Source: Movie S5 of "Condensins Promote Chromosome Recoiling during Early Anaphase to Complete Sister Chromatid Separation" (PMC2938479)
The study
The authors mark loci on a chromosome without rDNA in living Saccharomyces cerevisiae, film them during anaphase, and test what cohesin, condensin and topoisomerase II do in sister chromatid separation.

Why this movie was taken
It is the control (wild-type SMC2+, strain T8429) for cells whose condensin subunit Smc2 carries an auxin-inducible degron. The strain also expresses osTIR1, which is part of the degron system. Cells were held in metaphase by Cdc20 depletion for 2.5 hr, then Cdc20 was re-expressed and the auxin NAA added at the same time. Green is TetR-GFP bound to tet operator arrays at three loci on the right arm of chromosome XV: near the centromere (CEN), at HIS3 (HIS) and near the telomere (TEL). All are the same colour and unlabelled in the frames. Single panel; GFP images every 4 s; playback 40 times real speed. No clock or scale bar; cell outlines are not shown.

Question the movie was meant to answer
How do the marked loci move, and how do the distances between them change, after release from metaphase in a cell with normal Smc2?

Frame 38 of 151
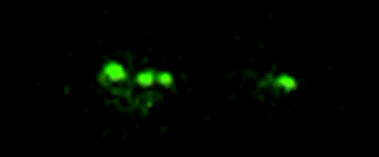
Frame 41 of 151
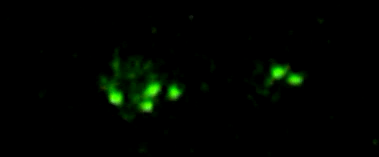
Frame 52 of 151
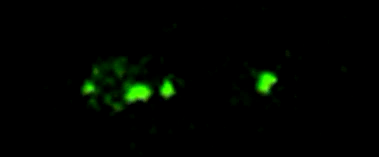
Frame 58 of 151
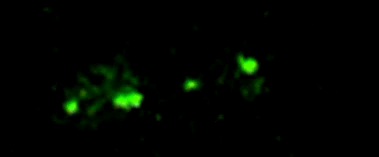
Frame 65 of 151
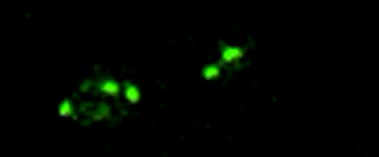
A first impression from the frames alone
The sister arms shorten in opposite segment order: proximal half first on the leading sister, distal half first on the trailing sister. Seen: in frames 38-58 the leading HIS3 stays beside its CEN while its presumed TEL is far away, so the proximal segment is short and the distal one long. In frames 73-107 the trailing HIS3 and presumed TEL are mostly fused or close while CEN stays across the lobe, so the distal segment is short and the proximal one long. Established: HIS3 lies roughly mid-arm on XV right, so genomic length alone should not give such unequal, opposite spacings. Inference: arms may not simply shorten from the centromere outward. The leading order could reflect a distal link, and the trailing order distal chromatin collapsing while CEN is held at the pole. Identities rest on order alone.

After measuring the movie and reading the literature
Sister arms briefly differ; opposite order unproven
In one dividing yeast cell the two sister chromosome arms were spaced in opposite ways for about a minute, but at other times they matched, so a true opposite order of shortening is not shown, and the bud-bound arm behaves as the paper already describes.

When a yeast cell divides, the two copies of a chromosome are pulled apart by their centromeres. The finding says that the arm going into the bud shortened its inner half first and the arm left in the mother its outer half first. Deciding this needs coloured loci, 3D distances and several wild-type cells; none was available, so this is one cell in projection.

The bud-bound half is real and is the paper's main result. In frames 38-53 HIS lies at or beside its centromere while TEL is still in the mother lobe; TEL crosses by about frame 62. Figure 4Bii labels this cell that way. The text describes stretching and recoiling from centromere to telomere against leftover cohesion, so the reader's 'distal link' is the published explanation.

The mother-bound half is mixed. In favour, at the same frames 48-58 the mother arm has the shorter outer half in 8 of 9 scored frames while the bud arm has the shorter inner half. Its inner half also closes last: all three spots form one blob in 12 of 12 frames at 140-151. Against, in frames 36-47 the mother arm's inner half was the shorter in 9 of 12, like the bud arm. Its outer half then stayed at 25 px while the inner half lengthened from 17 to 38 px, so the flip was not outer shortening. Its HIS and TEL spots began clustered in frames 1-18 and reopened at 107-110. In frames 73-107, the reader's window, both arms show the centromere apart and the outer pair unresolved: 23 of 35 frames in the mother, 25 of 35 in the bud, with 7 more bud frames fully merged and uninformative.

My reading, an inference at about 65%, is that the mother arm is little stretched and wanders in its nucleus before gathering late. Its 1.9 um inner half is within the resting length implied by the paper. One smc2-aid cell also has its mother centromere well away from the other spots, although bud-sister spots lie in that cluster too. Against this, the centromere stays 1.9 um away for about 140 s, longer than simple wandering suggests.

Trailing identities rest on order and hand assignment, and spots saturate. The paper notes stretching of the mother-bound arm only for unusually large mothers, and later work treats mother and bud as not directly comparable. Figure S4 was not opened. What survives is the published bud-arm order; a separate schedule for the mother arm is possible but not shown.

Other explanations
1. Trailing distal chromatin compacts first while CEN is held at the pole (first reader). For: 8/9 frames at 48-58, 11/13 at 59-71, pair unresolved in 23/35 at 73-107, proximal closes last. Against: proximal short at 36-47 (9/12), pair clustered from frame 1 and reopening at 107-110. No force or compaction measured. About 15%.
2. Spot-identity error on the trailing arm (HIS and TEL swapped, or bud TEL confused with mother TEL). For: one colour, unlabelled in Fig 4Bii, ambiguous frames 34-35 and 45-47. Against: CEN is fairly continuous at the outer edge. About 12%; it would also weaken my own trailing numbers at 24-71.
3. Depth overlap: loci fused in projection but apart in z. For: stacks were projected. Against: would need to persist over many frames. About 8%.
4. Distal sister link on the leading TEL: not a rival but the paper's explanation of the leading arm; not tested for the trailing arm.

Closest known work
Nearest: PMC2938479 (opened; source paper): same cell, same leading order and explanation. Left as new: only the spacing of the unlabelled mother-bound arm in one cell.
PMC5678280 (opened in passages; Hos1, 2017): same three loci, identified because they segregate in that order, timed in the bud; no mother-arm order in the passages read.
PMC4755758 (opened in passages; Kruitwagen 2015): TRP1-LYS4 distance by stage in mother cells only, stating that mother and bud are not directly comparable (citing Neurohr 2011). One interval, so no segment order.
PMC9586560 (listing only): not opened.

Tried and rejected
Brightness to count loci: rejected, spots saturate; blob area used. Automatic labels for trailing loci at 24-71: replaced by order-based hand assignment from detected peaks, so those counts inherit the identity assumption; ambiguous frames 30-35 and 51-52 were left out. My first draft counted 32/35 leading frames as 'pair unresolved'; 7 of those had all three loci merged, so it is now 25/35. My first draft also understated that frames 48-58 are opposite at matched times; corrected. mmc2.mov and mmc3.mov not available. Searches showed no report of opposite segment order, in titles and abstracts of open papers only.

